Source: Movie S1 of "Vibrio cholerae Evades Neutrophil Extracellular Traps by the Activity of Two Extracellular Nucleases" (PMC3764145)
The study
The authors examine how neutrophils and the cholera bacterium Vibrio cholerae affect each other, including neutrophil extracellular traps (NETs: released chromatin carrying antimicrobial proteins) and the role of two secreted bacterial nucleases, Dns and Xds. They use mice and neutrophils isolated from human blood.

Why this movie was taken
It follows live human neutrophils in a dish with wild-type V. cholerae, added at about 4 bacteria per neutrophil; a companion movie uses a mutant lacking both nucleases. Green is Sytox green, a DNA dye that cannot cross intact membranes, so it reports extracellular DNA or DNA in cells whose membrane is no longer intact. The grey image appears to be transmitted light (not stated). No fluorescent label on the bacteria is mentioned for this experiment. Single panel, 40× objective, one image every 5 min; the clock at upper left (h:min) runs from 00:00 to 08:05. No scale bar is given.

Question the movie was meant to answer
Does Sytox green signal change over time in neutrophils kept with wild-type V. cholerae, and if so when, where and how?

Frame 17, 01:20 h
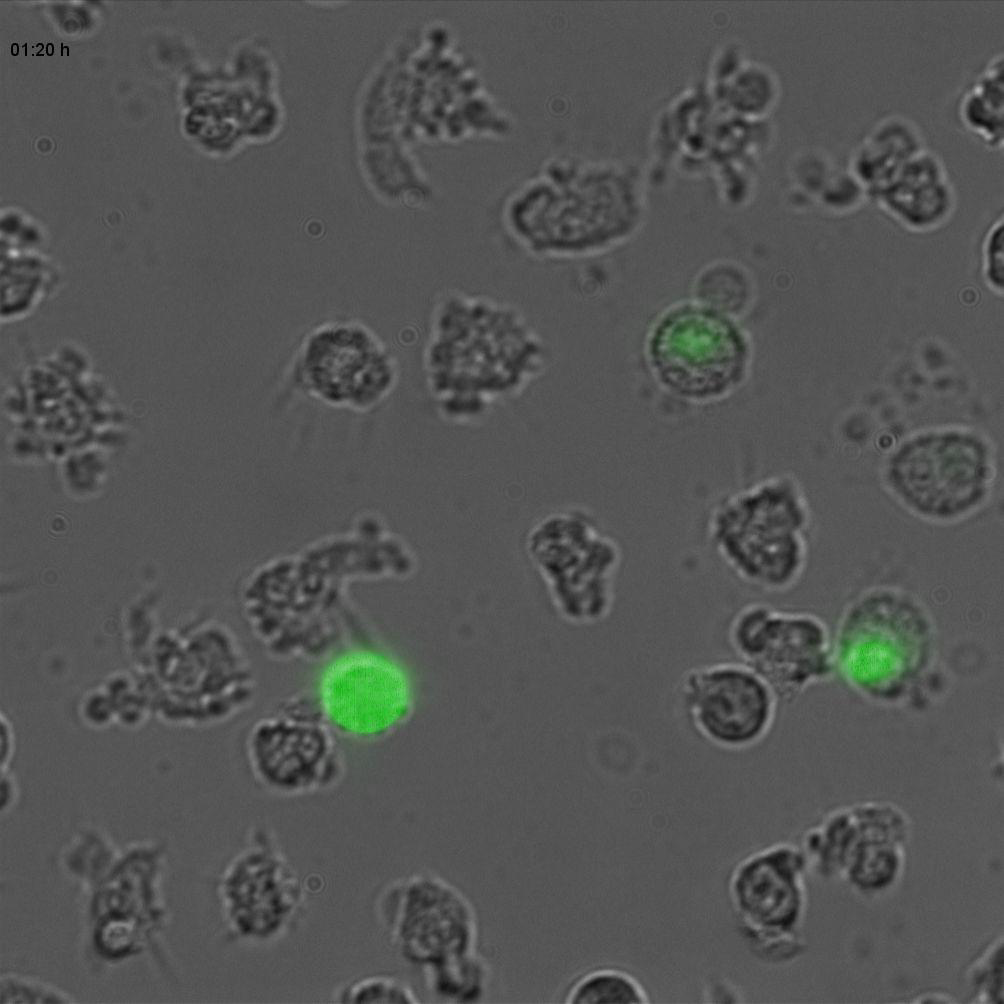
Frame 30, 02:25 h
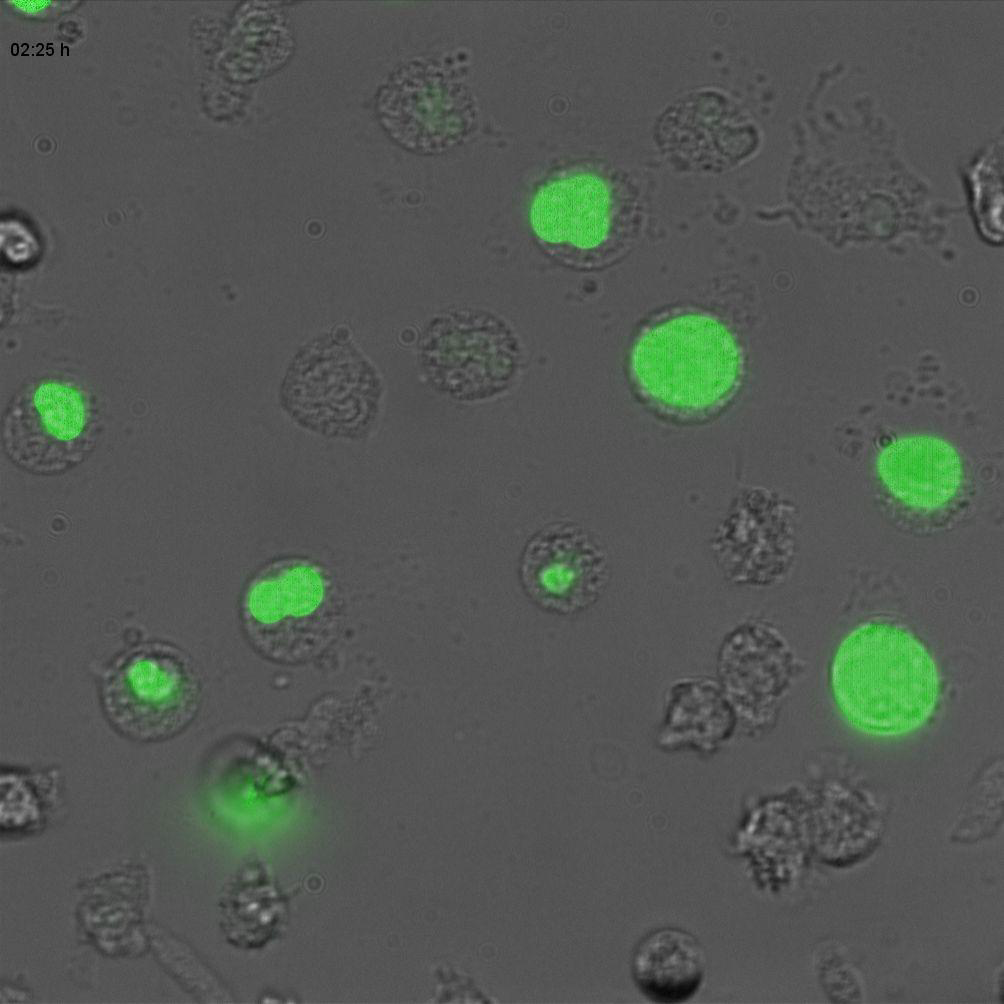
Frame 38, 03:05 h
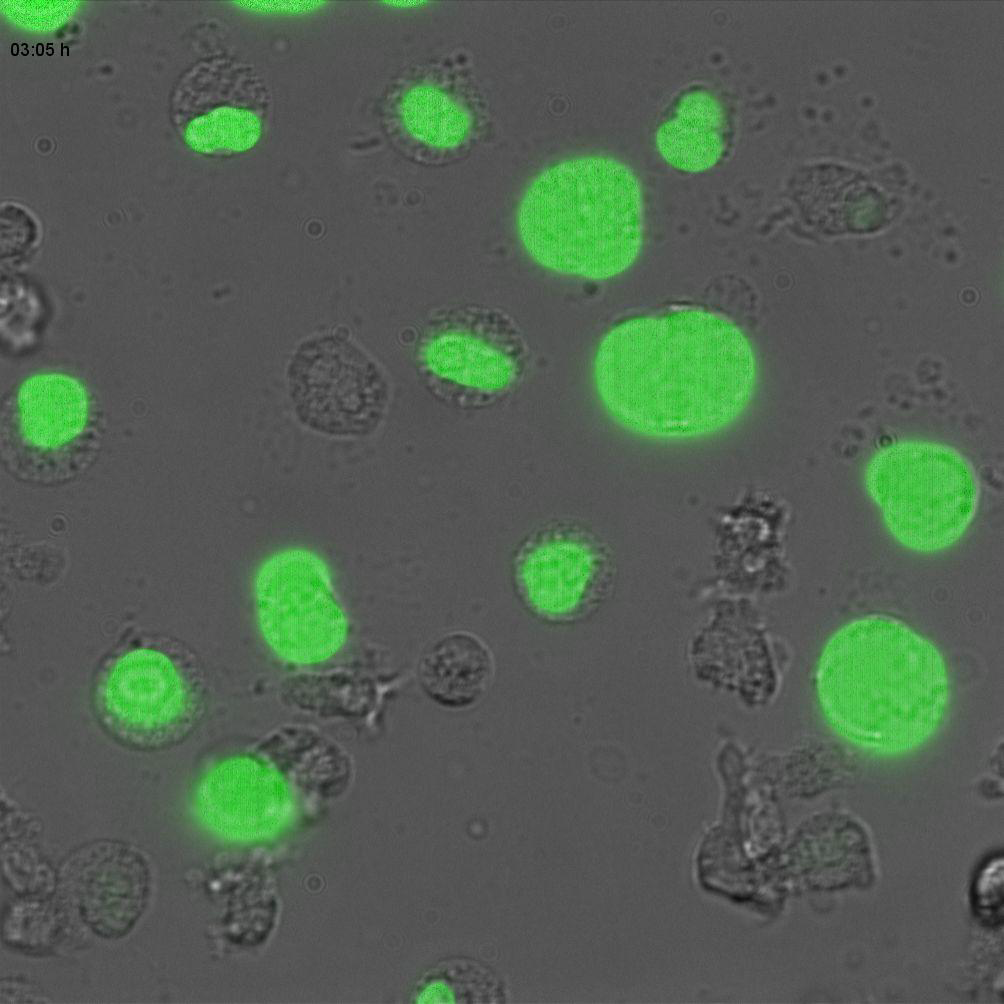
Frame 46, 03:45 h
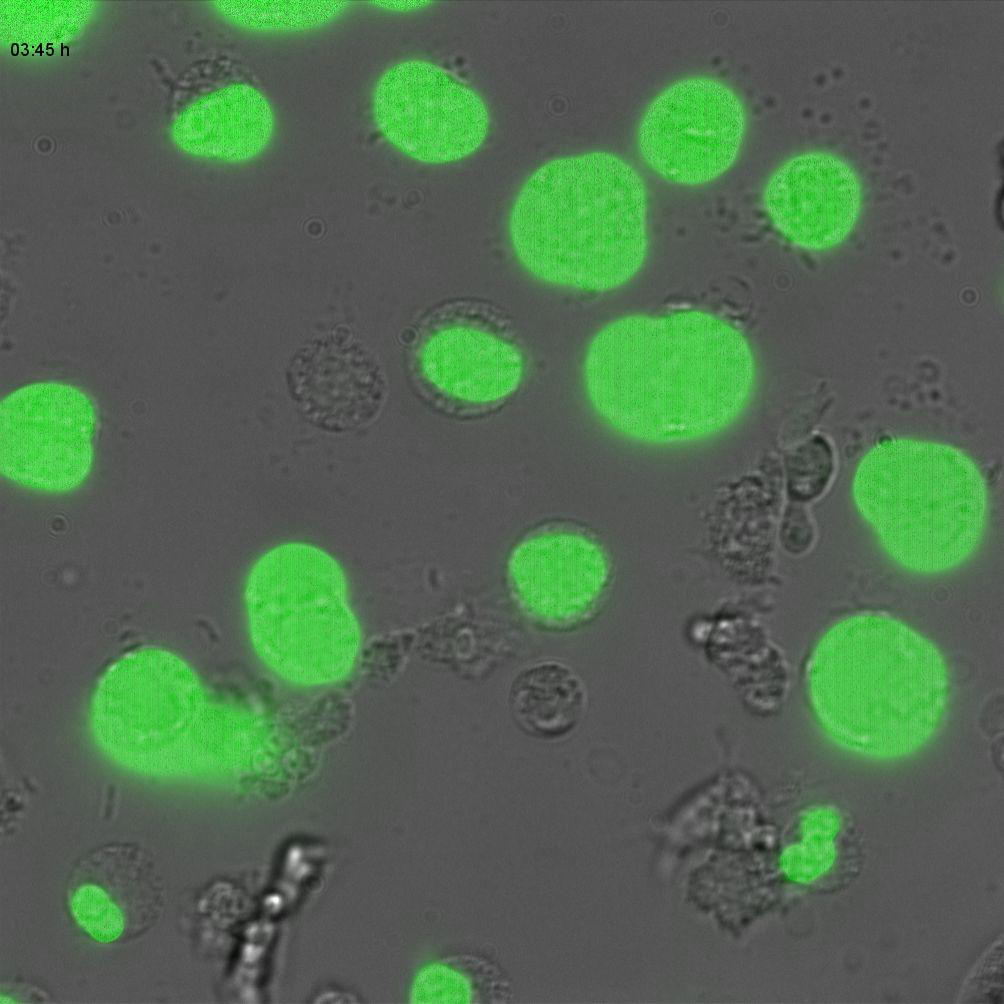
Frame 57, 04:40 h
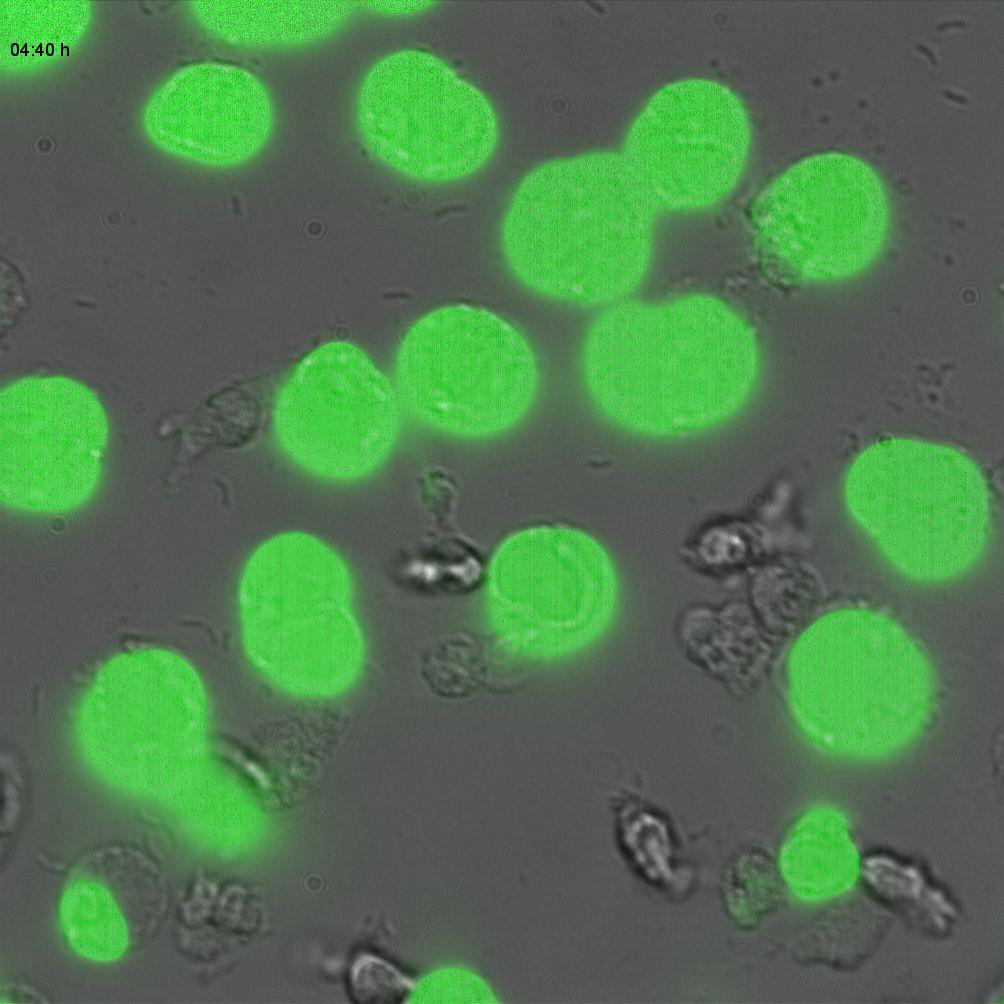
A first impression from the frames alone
Chromatin tends to be lost in the order it was exposed, and later-exposed chromatin has a shorter lifetime. Seen: the three second-wave cells on the right (stained by about 01:20) are the masses that fade first, at about 05:45-06:45. The first dead cell's smear is nearly gone by about 06:10. The upper-right cell stained by 01:50 and the two-lobed left cell follow at about 06:25-07:05. Top and central cells stained at about 02:30-03:00 go mostly at 07:05-07:40. Lifetimes are not constant: roughly 5 h for the earliest cells, about 3 h for the one filled at 04:00, and about 2.3 h for the one filled at 05:20. Inference: two clocks may act together. One is local (age or maturation of the chromatin) and sets the order. The other is shared by the field (nuclease accumulating as rods become dense) and shortens later lifetimes. The notes only say that each mass decays on its own schedule. Saturation hides the start of each loss, so only the order and rough lifetimes are usable.

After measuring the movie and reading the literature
Earlier-swollen neutrophil DNA tends to vanish first
In one field of human neutrophils with cholera bacteria, DNA masses that had swollen earlier usually vanished earlier (106 of 114 comparable pairs), but 18 masses exposed over four hours were all half gone within 1 h 40 min, so a shared late event sets most of the timing.

Two limits come first. There is only one wild-type field, and no test with a fixed nuclease dose on NETs of known age exists. Also, part of the order appears in bacteria lacking both nucleases, one of the outcomes the first reader said would refute the idea.

When neutrophils die here, their nuclear DNA takes up Sytox green and swells into a bright disc. I followed 20 masses with wild-type bacteria; 18 lost half their signal by 08:05. Earlier entry of dye meant earlier loss in 102 of 121 pairs (17 reversed), and earlier swelling in 106 of 114 (4 reversed). The order survives threshold changes and removal of the three leading cells, though with six influential cells gone the slope on entry drops to 0.12. Two late, abruptly filled masses preceded five earlier ones, and two slow swellers lasted to 7:50. The first dead cell moves and blurs, and should not be counted.

The shorter lives of later masses are real but nearly arithmetic: dye entry spans four hours, half-loss 1 h 40 min. The informative number is the slope. Each hour's delay postpones loss by only 0.3-0.4 h, so a shared clock dominates and a smaller mass-specific factor remains. A nuclease dose that rises with time could give a similar slope and is not excluded. That bacterial nuclease is the shared clock is inferred from the mutant movie and the paper's assays, with nuclease induction by NETs in Fig 5A as one possible reason for lateness.

In the mutant only 2 of 16 early masses fall below half of peak, yet those swollen earlier dim more (rho 0.68; 62 of 76 pairs). Dropping one compact cell raises rho to 0.87, a choice made after seeing the data; core fade time gives only 0.37-0.48. In six dimming masses the bright core shrinks while the faint footprint barely changes. They dim in place, through thinning, lifting, defocus or dye loss; I saw no sideways spread. Wild-type masses checked disappear altogether. So the mutant order may or may not share a cause with the wild-type order.

The paper reports overall loss and nuclease dependence, and calls the mutant signal quite stable, although its 8 h panel shows dimming. I found no single-mass order or lifetime there, nor in nine literature searches. The ordering is a modest lead; the mechanism is untested. Unclipped z-stacks with a fixed DNase dose added to NETs of known swelling age would decide it.

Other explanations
1. Dose from one rising field-wide nuclease, no maturation (about 20%). For: gives an intermediate slope; residual SD 0.23 h from swelling time, near the line's 0.20. Against: 0.34 h from entry (line 0.31); abrupt N and O precede five earlier masses; order in the mutant. Not excluded.
2. Nuclease-independent thinning, lifting or defocus sets the order, nuclease finishes it (about 30%, overlapping the best account). For: mutant order (n=16, rho 0.68); dimming in place; rods still visible nearby; plate signal with mutant does not fall over 14 h. Against: weak on core fade time (0.37-0.48); compact, first-stained d hardly fades; no sideways expansion was measured; height not recorded.
3. Chance or leading cells in one field (about 10%). For: slope falls to 0.12 when six influential cells are removed. Against: rho stays 0.62-0.72 (n=12).
4. Clipping: low-DNA masses drop below threshold first (under 10% alone). For: with Q, R, R2 removed, area correlates with loss (0.63, p 0.011, n=15). Against: over 18 masses 0.25, p 0.33; order stable over five thresholds.
5. Photobleaching (under 5% in wild type). Against: hours of plateau, then loss in 20-65 min. In the mutant, slow dye loss is not excluded.
6. Later chromatin intrinsically shorter lived: no independent support, since a shared end gives the same pattern.

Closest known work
Nearest: PMC3764145 (source, opened). Same movie and nuclease-dependent loss; left as new are the per-mass order, the better fit of swelling time than dye entry, the slope of 0.3-0.4, and partial age-ordered dimming in the mutant.
PMC6138659 (passages opened): chromatin swelling drives NET release in single cells; no loss order in passages read.
PMC9959986 (passages opened): time-lapse nuclease degradation of synthetic DNA-histone structures compared with NETs; structure affects susceptibility, age not tested there in passages read.
PMC6746945 (passages opened): Xds appears associated with the bacterial surface, so local contact as well as accumulation could matter; no NET timing.
PMC10285529, PMC5529471 (keyword passages opened): live quantification of NET formation; no loss order in passages returned.
PMC6736959, PMC13347837, PMC5368189: search openings only, not opened.

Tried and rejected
Position as cause in wild type: x,y terms add nothing to the entry or swelling fits; Moran near zero. A quadratic map of position alone reached residual SD 0.34 h but AICc -20.5, worse than shared clock only. Threshold artefact: order stable from 20 to 110. Age-only and shared-clock-only models: both worse than a free slope. Exponential dose model: no better than a line, not excluded. Sideways dispersal in the mutant: not seen in six masses. Early traces with overlapping discs gave false onsets where the moving first dead cell crossed; replaced by nearest-seed territories with start frames set by eye. Rod count is contaminated early by cell granules. Quorum-sensing control of dns: searched, no decisive paper opened.

